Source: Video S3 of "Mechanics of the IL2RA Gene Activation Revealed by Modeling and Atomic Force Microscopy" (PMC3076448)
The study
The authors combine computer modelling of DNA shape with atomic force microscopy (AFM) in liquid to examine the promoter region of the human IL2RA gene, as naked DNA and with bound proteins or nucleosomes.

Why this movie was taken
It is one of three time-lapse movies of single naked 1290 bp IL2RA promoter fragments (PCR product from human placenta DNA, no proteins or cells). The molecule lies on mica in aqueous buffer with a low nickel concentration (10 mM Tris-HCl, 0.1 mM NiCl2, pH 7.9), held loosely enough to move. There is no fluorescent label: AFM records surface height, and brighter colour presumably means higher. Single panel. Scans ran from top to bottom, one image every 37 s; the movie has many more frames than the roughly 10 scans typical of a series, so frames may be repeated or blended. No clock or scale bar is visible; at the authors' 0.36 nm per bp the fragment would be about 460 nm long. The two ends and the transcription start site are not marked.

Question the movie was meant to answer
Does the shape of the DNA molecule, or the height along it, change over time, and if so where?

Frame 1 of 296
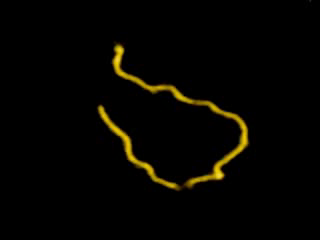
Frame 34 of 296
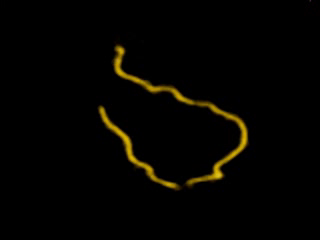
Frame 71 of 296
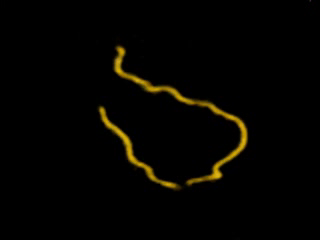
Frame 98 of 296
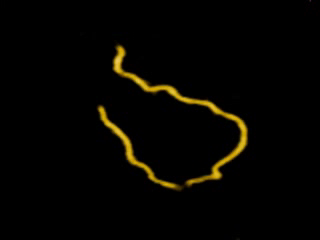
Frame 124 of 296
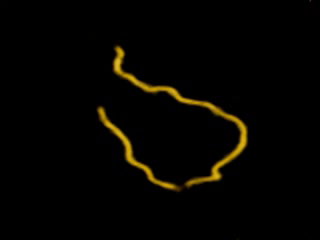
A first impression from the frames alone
The high bend and the low stretch lie only about 100–130 bp apart, so they may be mechanically or functionally paired. By a rough trace of the contact sheets, the bend lies near 0.41 and the low stretch near 0.32 of the contour from the plain end. As I recall, the IL2RA regulatory element PRRII lies around 100 bp upstream of the start site, and the study proposes an intrinsic supercoil there with DNA melting near the start. A compact, over-bent site beside an under-height site would resemble that arrangement. This assignment is a guess, because neither end is marked. In addition, the bend varies strongly in height without a matching change in the link, so coupling is not shown.

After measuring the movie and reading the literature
High bend and low gap: already published pair
On this one DNA molecule a bright sharp bend and a nearly invisible stretch stay about 120 base pairs apart in all seven images, as the authors already show and interpret (a supercoil beside a partly opened gene start), but nothing measured shows that one acts on the other.

A naked DNA fragment carrying the human IL2RA promoter lies on mica, with a bright sharp bend and a nearly invisible stretch on its lower arm. The movie is about seven scans blended into 296 frames, so every count here is of seven images of one molecule.

What the claim of pairing would need comes first. A height correlation could be tested: it is weak once images are normalised (r = 0.3, p = 0.5), though raw Spearman reached 0.75 (p = 0.052). An order of events cannot be seen, since both features exist from the first image. End labels, mutation and strand-opening probes cannot be run here.

What is seen is plain. In 7 of 7 images the low stretch lies at 0.32 of the contour from the plain end and the bend at 0.41, 118–124 bp apart. The low stretch is the lowest place in 7 of 7; the bend is the brightest in only 4 of 7. DNA running along the horizontal is dim throughout this movie, and the gap is horizontal, so I asked whether scanning or line flattening makes it. It does not suffice: the gap is 4.8–10.6 SD below other horizontal DNA.

The first reader guessed PRRII and the start site. The paper says exactly this. Figure S7 shows the same molecule with ends labelled, a star for the start site on the gap, and a height dip near -25. With those labels my positions are -107 to -115 for the bend and about -1 to +12 for the low stretch, against PRRII at -137 to -64. The authors call the bend a left-handed supercoil, read the dip as base-pair opening, and propose that the first favours the second. The finding is theirs; only my spacing figure is extra.

The pair does not persist in the other two movies. A start-site dip is the lowest window in 1 of 3 traced S1 images and 0 of 8 in S2; S2's later bright bend sits near -50, slightly outside PRRII within tracing error.

Orientation remains inferred. The labelled 3' end is higher in 5 of 7 images, as the authors' rule predicts, but only slightly. Figures S3A''' and S6A look like the same S2 image with ends exchanged, judged by eye. If this molecule were reversed, the features would lie near -454 and -335.

Related work shows distant base opening in supercoiled minicircles, predicted plectonemes about 100 nt upstream of prokaryotic start sites, and bubbles at plectoneme tips in simulation. Many end-labelled molecules, scanned at two angles, would settle position and spacing.

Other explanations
(1) Scan or processing artefact as the main cause of the dip, 0.15 (lowered by). For: horizontal DNA is dim in 7 of 7 images; images were flattened line by line, thresholded and filtered. Against: the dip is 4.8–10.6 SD below other horizontal DNA; the trend is weaker in S1 (rho -0.09 to -0.20) and S2 (-0.15 to -0.36). Thresholding can still turn a shallow low into a gap.
(2) Locally thin, damaged, nicked or loosely held DNA, or a hollow in the surface, about 0.65 together; none can be separated from opening by brightness.
(3) Molecule reversed, 0.35: features at about -454 and -335, outside PRRII and the start site. Rough pitch-curve test: r = -0.19 labelled, -0.22 flipped, no choice. The same test gave S1 frame 1 -0.41 labelled, 0.18 flipped (against the labels) and S2 frame 50 0.42 labelled, -0.11 flipped (for S6A), so it is unreliable. Against reversal: end heights, 5 of 7.
(4) Chance neighbours: no spacing statistics over many molecules exist.
(5) Fold, knot or adsorbed particle at the bend: not excluded.
Rivals 1–2 concern the dip, 3 the assignment, so they do not sum to one.

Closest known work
Nearest: PMC3076448 (source, opened): same molecule, same two features, same proposed link; nothing in the finding itself is left as new beyond my number for the spacing (121 bp, one molecule). PMC8478907 (opened, passages): negative supercoiling disrupts base pairs at distant sites in 336 bp minicircles; closed circles, nuclease mapping. PMC6301789 (opened, passages): plectonemes predicted about 100 nt upstream of prokaryotic start sites; constrained, positively supercoiled DNA, no melting. PMC5224516 (opened, passages): simulated bubbles at plectoneme tips, not 120 bp away. PMC7228070 (abstract only): simulated unwinding of TATA-box DNA gives long-range coupling and melting.

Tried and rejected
First S1/S2 traces short-cut across gaps, discarded; retraced with hand waypoints, good to perhaps ±40 bp. First bend window caught another bright site in frames 99, 198, 247; narrowed. Scan direction as main cause of the dip: rejected after comparing with other horizontal DNA. Coupling by height correlation: not supported after normalisation. Orientation by pitch curve: inconclusive and contradictory across movies. Brightness is not calibrated to nm. Treating 296 frames as independent: rejected.

